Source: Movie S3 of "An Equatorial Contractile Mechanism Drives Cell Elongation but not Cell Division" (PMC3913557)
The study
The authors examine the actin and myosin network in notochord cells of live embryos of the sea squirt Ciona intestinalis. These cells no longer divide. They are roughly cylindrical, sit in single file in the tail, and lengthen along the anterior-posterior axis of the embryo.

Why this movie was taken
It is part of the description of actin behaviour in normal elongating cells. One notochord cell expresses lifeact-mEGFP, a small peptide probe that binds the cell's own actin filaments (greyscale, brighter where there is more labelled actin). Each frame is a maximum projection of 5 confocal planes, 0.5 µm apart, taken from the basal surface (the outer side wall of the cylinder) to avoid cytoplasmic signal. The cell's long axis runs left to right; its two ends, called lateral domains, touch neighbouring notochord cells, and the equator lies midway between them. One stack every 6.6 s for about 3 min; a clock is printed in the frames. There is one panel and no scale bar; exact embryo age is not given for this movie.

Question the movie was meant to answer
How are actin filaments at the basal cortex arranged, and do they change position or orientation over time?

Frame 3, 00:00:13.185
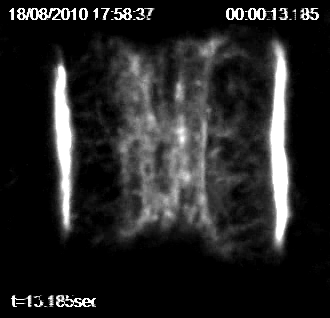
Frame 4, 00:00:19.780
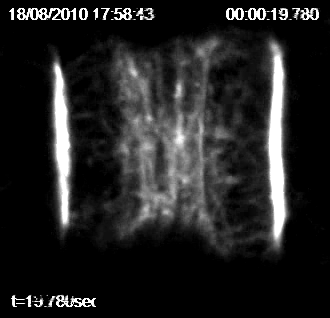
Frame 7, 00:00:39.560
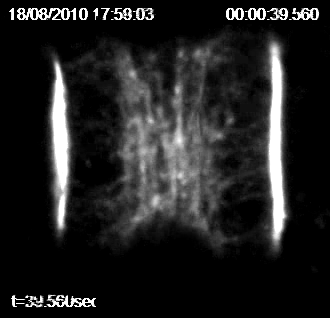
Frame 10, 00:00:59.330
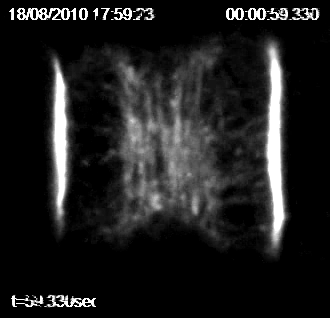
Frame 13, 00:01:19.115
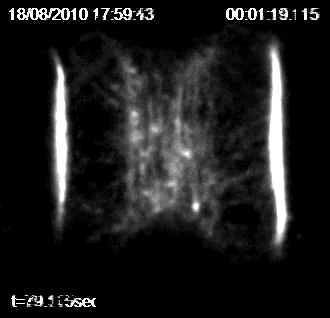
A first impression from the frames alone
Short lengthwise links form repeatedly between transverse bundles and resolve into foci. Seen: the late bridge is not unique. A lengthwise link near the lower margin (frames 2-5) gives way to a bright focus (6-8). Another curved lower link (11) is followed by separate foci (12-13). Two short lengthwise pieces, one curved between the edge bundle and its neighbour and one beside the central bundle, lie at about the same circumferential level (14-16). They are followed by the longer bridge at a slightly different level (19-27), which breaks into foci. Inference: links oriented along the long axis may be a recurrent element that pulls bundles together or holds belt width, with a form-contract-dissolve cycle. Mechanically this would be a lengthwise component inside a structure thought to act circumferentially. The link-to-focus conversion could instead be disassembly with unrelated foci.

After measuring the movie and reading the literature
One clear actin bridge; repeating cycle not shown
In one sea squirt notochord cell, a lengthwise strand of actin crosses between the hoop-like bundles of the cell's belt for about a minute, but the four other link-like features are short or weak, bright spots come first in at least three of the five cases, and a repeating pull-and-dissolve cycle is not shown.

The tests the proposed cycle needs most, cutting a link and imaging myosin, cannot be run on this movie, and the order it predicts came out mostly against it.

The actin belt of this notochord cell is built of hoop-like bundles. The first reader saw lengthwise strands repeatedly joining the hoops, then turning into bright spots, and proposed a form-contract-dissolve cycle.

One strand of the five features, in one cell, is clear. In frames 19-27 a beaded line, often 28 pixels or longer, runs from the central bundle toward the edge bundle for about a minute. Its length exceeds that of strands arising when narrow image columns are shifted against one another; its lifetime is not unique in the belt. The other four features can be seen but are short. Before frame 17, short lengthwise segments exceed that null in number, not in length, and in persistence only at the looser threshold. A cruder null gave no excess at two of three thresholds, and compression blocks favour horizontal alignment. "Repeatedly" therefore rests on weak events in one cell.

In three of the five features the bright spot precedes the link; one is ambiguous; only the link of frames 2-5 precedes its spot. Spots do remain after the bridge and the right mid-belt piece fade, but spots were there beforehand. Strands attached to existing nodes fit better than strands condensing into foci.

Spacing between edge and central bundles falls and recovers with the bridge, by about 7 pixels at its level and 4 just below, with weaker or no relation elsewhere. This is one event, and the bridge's own pixels may bias it. The other two links tested show no sustained approach.

A serious alternative remains: the bridge lies on a brightness step seen in most of the movie, and a faint ridge at that level continues right of the belt. A surface ridge or tissue contact line could organise or mimic it. Brightness and cell outline also shift around the time it forms.

Movie S4, one other cell with another probe, shows no comparable bridge, although a synthetic one was recovered; it too has surplus short segments. The other movies cannot test this.

The source paper, the nearest known work, reports short lengthwise filaments moving into the belt and merging, illustrated from this movie; I found no mention of links within the belt. What is left as new is a single long bridge. Occasional cross-connection in a crosslinked cortex is my inference; tension, cause and any cycle are untested.

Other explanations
1. Border or ridge running along the cell (cell-surface ridge, contact line with flanking tissue, or limit of the in-focus cap), about 28%. For: the bridge lies on a brightness step, belt brighter below, which is the strongest rise in the belt rows tested in most frames, drifting from y about 115 to 120 and then 126-133 (not in frames 1, 15 and 16). In frames 17-30 a ridge at y 130-132 also appears right of the belt (z 2.3-2.8). Against: the bridge is beaded, slightly tilted and transient. No second channel marks neighbouring tissue, so this cannot be tested here.
2. Strand under tension pulling bundles together, about 10%. Laser cutting and myosin imaging, the tests it needs, cannot be run. For: edge-to-central spacing shrinks with the bridge and recovers: 43.6 to 36.3 to 47.3 px at its level (r -0.74), 41.8 to 37.5 to 41.7 px just below (r -0.70). Against: weaker or no relation elsewhere (r 0.07 above; -0.37, -0.46, -0.19 below), one autocorrelated event, bridge pixels can bias the peaks. Other features: lower link 28.3, 27.6, 29.0, 25.9, 26.7, 28.2 px and then wider (a brief dip in frames 4-5, not seen in the y 180-190 band); mid-belt piece 16.4-18.7 px, no sustained approach.
3. Chance alignment, focus change and codec blocks, about 12% for the bridge and a serious rival for the four weak features. For: checks. Against: length in checks.

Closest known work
Nearest, opened in passages: PMC3913557 (source paper, same movie). Same: short lengthwise actin filaments approach the belt and merge with circumferential ones. Different, and what is left as new: one long strand inside the belt, lasting about a minute, in one cell. PMC4612727 (opened, passages): same cell type; bundles flow to the equator and actin patches fuse into the ring; no lengthwise links in the passages seen. PMC7546906 (opened, passages): C. elegans cytokinetic ring; plastin and myosin align and compact equatorial bundles; cites bundles surrounded by a mostly branched network; same idea of cross-connection, different cell, no such bridge seen. PMC13042197 (abstract only): ascidian notochord, cyclic detachment and inward contraction of bundles from the basal equatorial ring; could explain changing gaps, untested. PMC4714978 (abstract only): arcs fuse laterally into thicker bundles in cultured cells.

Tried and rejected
Per-frame null with wrap-around: set aside because wrapping adds false edges, but it disagrees at two thresholds and is reported. Fixed seam in image or codec as cause of the bridge: unlikely, since its line drifts and the block excess is about 1.6 grey levels. Uniform approach of bundles during every link: not found. Peak tracking in bands 190-205 and 205-214 for the lower link jumped between bundles, and the right-bundle column for y 190-208 failed; neither was used. A first S4 test returned nothing and was rerun.

